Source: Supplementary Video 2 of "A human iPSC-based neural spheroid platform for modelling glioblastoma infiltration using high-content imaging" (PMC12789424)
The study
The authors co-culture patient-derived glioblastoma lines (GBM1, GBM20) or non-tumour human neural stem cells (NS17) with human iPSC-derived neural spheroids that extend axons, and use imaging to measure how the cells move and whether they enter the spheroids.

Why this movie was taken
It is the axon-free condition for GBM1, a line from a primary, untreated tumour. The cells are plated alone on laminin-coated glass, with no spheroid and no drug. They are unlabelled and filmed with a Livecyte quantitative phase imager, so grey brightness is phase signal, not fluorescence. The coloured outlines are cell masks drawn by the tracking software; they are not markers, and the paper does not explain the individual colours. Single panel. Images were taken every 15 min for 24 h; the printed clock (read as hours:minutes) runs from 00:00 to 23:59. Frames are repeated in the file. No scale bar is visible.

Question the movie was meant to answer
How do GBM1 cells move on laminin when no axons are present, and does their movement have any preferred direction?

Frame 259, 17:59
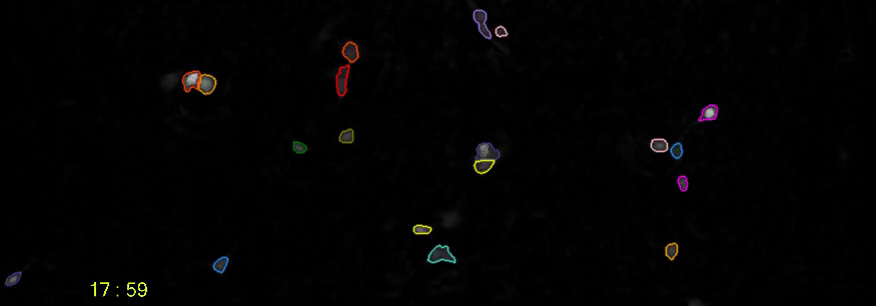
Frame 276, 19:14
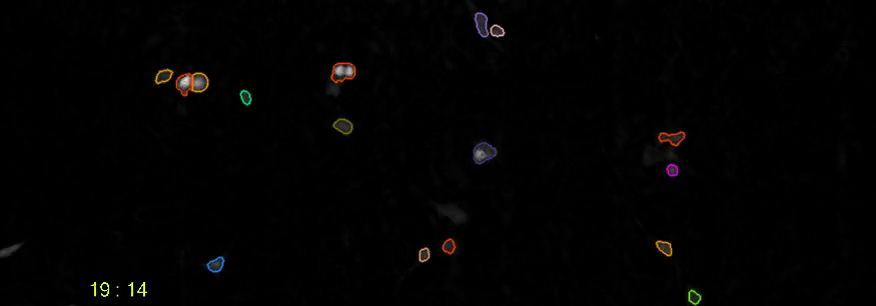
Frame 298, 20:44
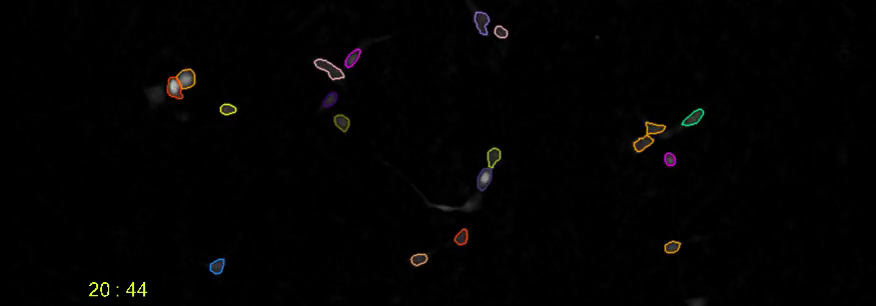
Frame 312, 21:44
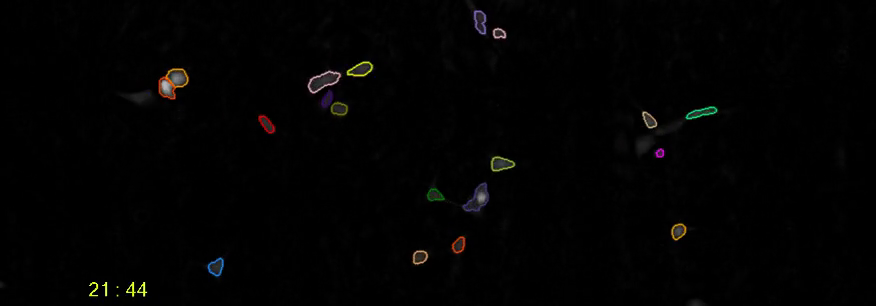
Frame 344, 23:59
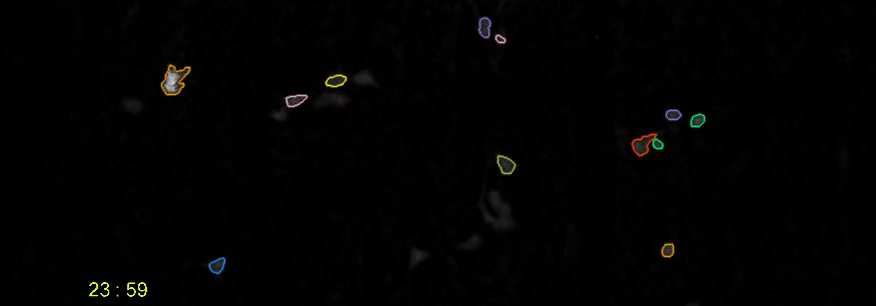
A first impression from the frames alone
The touching pair turns steadily one way through roughly a quarter turn, almost like a rigid body. Seen: until about 17:44 the line from the phase-dense cell to its partner wobbles but mostly points obliquely inward and toward the lower field. It is level by 18:14-19:44, tilts the other way by 20:29-20:44, and is steeper by 23:14. The small spur on the dense cell turns in the same sense, from outer-lower side (12:14) to underside (18:14) to inner-lower side (20:59), so the body appears to turn with the pair. The top-edge pair keeps its tilt, so the field is not rotating. Established: cohesive cell doublets of other types can rotate when their polarities point head-to-tail around a shared junction. Inference: this pair may have a coherent contact polarity that freely crawling cells here lack. Earlier notes recorded only outward drift.

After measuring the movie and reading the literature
Touching tumour-cell pair turns as one body
In one movie, one pair of touching human glioblastoma cells turned together by about 110 degrees in 7.5 hours while keeping its shape, but a faint third cell lay beside it and what drove the turn is untested.

One pair in one movie turned; what drove it is untested. No isolated doublet, polarity marker or replicate exists in this file.

The turn itself is real. After duplicates are removed there are 97 images, 15 min apart. The line from the phase-dense cell to its partner goes from -49° at 16:15 to +60° at 23:45, and an intensity-based axis gives the same change. With the coloured outlines inpainted, rotating the 16:15 image by 111° reproduces 23:45 with r=0.96, against 0.39 unrotated, and intermediate times agree with the axis within about 6°. Mask drift and a shape change in one cell do not explain this, and a lower-left cell shifts only about 4 px.

It is larger, earlier and less steady than first described: 13°/h, then 43°/h for one hour, then 6-8°/h, with 8 of 30 steps backwards. In the six preceding hours of contact the axis only rocked, net 6°. Earlier the spur moved without the axis, so the pair was not always rigid, and before firm contact the dense cell had swung the opposite way. A random angular walk gives such a turn with p between 0.003 and 0.10 depending on the null.

Brightening reveals a dim, mostly unmasked third cell beside the dense cell. It moved outward and down as the pair turned, and the fast hour coincides with its downward move. I prefer partial pulling by this neighbour, at about 45%. Several measurements weigh against it: its bearing turned 36° while the pair turned 91°, correlations are about 0.4 without a clear lead, turning came 30-45 min before the pair's leftward movement, and turning rates binned by gap overlap. Self-driven rotation and loose rocking remain open.

Three other movies gave no clear repeat but offered no clean pair, so absence is uninformative.

The source paper does not report it. It gives population angles, a preference index and speeds; Fig. 2 shows only the first frame. The nearest paper opened describes zebrafish hair-cell pairs that turn with wobble or only rock; pair rotation on micropatterns and unconfined epithelial cluster rotation are also known. What is left as new is one glioblastoma example. The deciding experiment is many GBM1 doublets on laminin, with and without a touching neighbour.

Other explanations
1. Intrinsic doublet rotation from contact polarity (about 28%). For: co-rotation with a persistent sign after 16:15; turning precedes leftward translation. Against: 6 h of contact with no net turn; bursty rate; opposite swing earlier; third cell present. Polarity untested.

2. Random or passive rocking of a loosely attached pair (about 25%). For: single steps of up to 24°; p up to 0.10 under one null. Against: rocking was bounded at 10:00-16:00, then a long one-way turn; other nulls give p 0.003-0.018; axis jitter does not follow the stationary cell (r about 0). Attachment untested. The pair's x position does share jitter with that cell (r=0.55), but this cannot turn the axis.

3. Artefact: mask boundaries, field rotation or one-cell shape change (about 2%). Against: outline-inpainted registration and the stationary cell.

Division was not tested directly; two bodies persist to 23:45 and the merged mask at 24:00 is a segmentation change.

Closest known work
Nearest: PMC10259515 (opened, passages). Zebrafish sibling hair-cell pairs rotate up to 180°, about half only rock, and turns include wobbling; it also summarises in vitro pair rotation as needing motility, adhesion and confinement. Same: one-way pair turn with wobble. Differs: in vivo, sister cells, many pairs.

PMC4824460 (opened, passages): models rotating cell pairs on adhesive micropatterns. Same: adherent pair turning. Differs: confined, not glioma, mainly a model.

PMC9943890 (opened, passages): unconfined T84 epithelial clusters rotate persistently in either direction. Differs: epithelial clusters.

Left as new: at most one unconfined glioblastoma pair on laminin showing a partial turn, cause unknown. Two targeted searches found no glioblastoma pair report; they cover open-access titles and abstracts only.

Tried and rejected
Mask-boundary artefact: rejected. Image jitter as cause of axis rocking: not supported. Automatic pair search in Videos 2, 1, 4, 6: large turns elsewhere come with big single-step jumps, fragments or clumps; one Video 6 bright cell with a fragment turned about 85° and came back to net 7°, so not repeats. Top-edge pair: measurement failed, not used. First crop of the pair was misplaced, redone in a check. PMC4205601 not available.

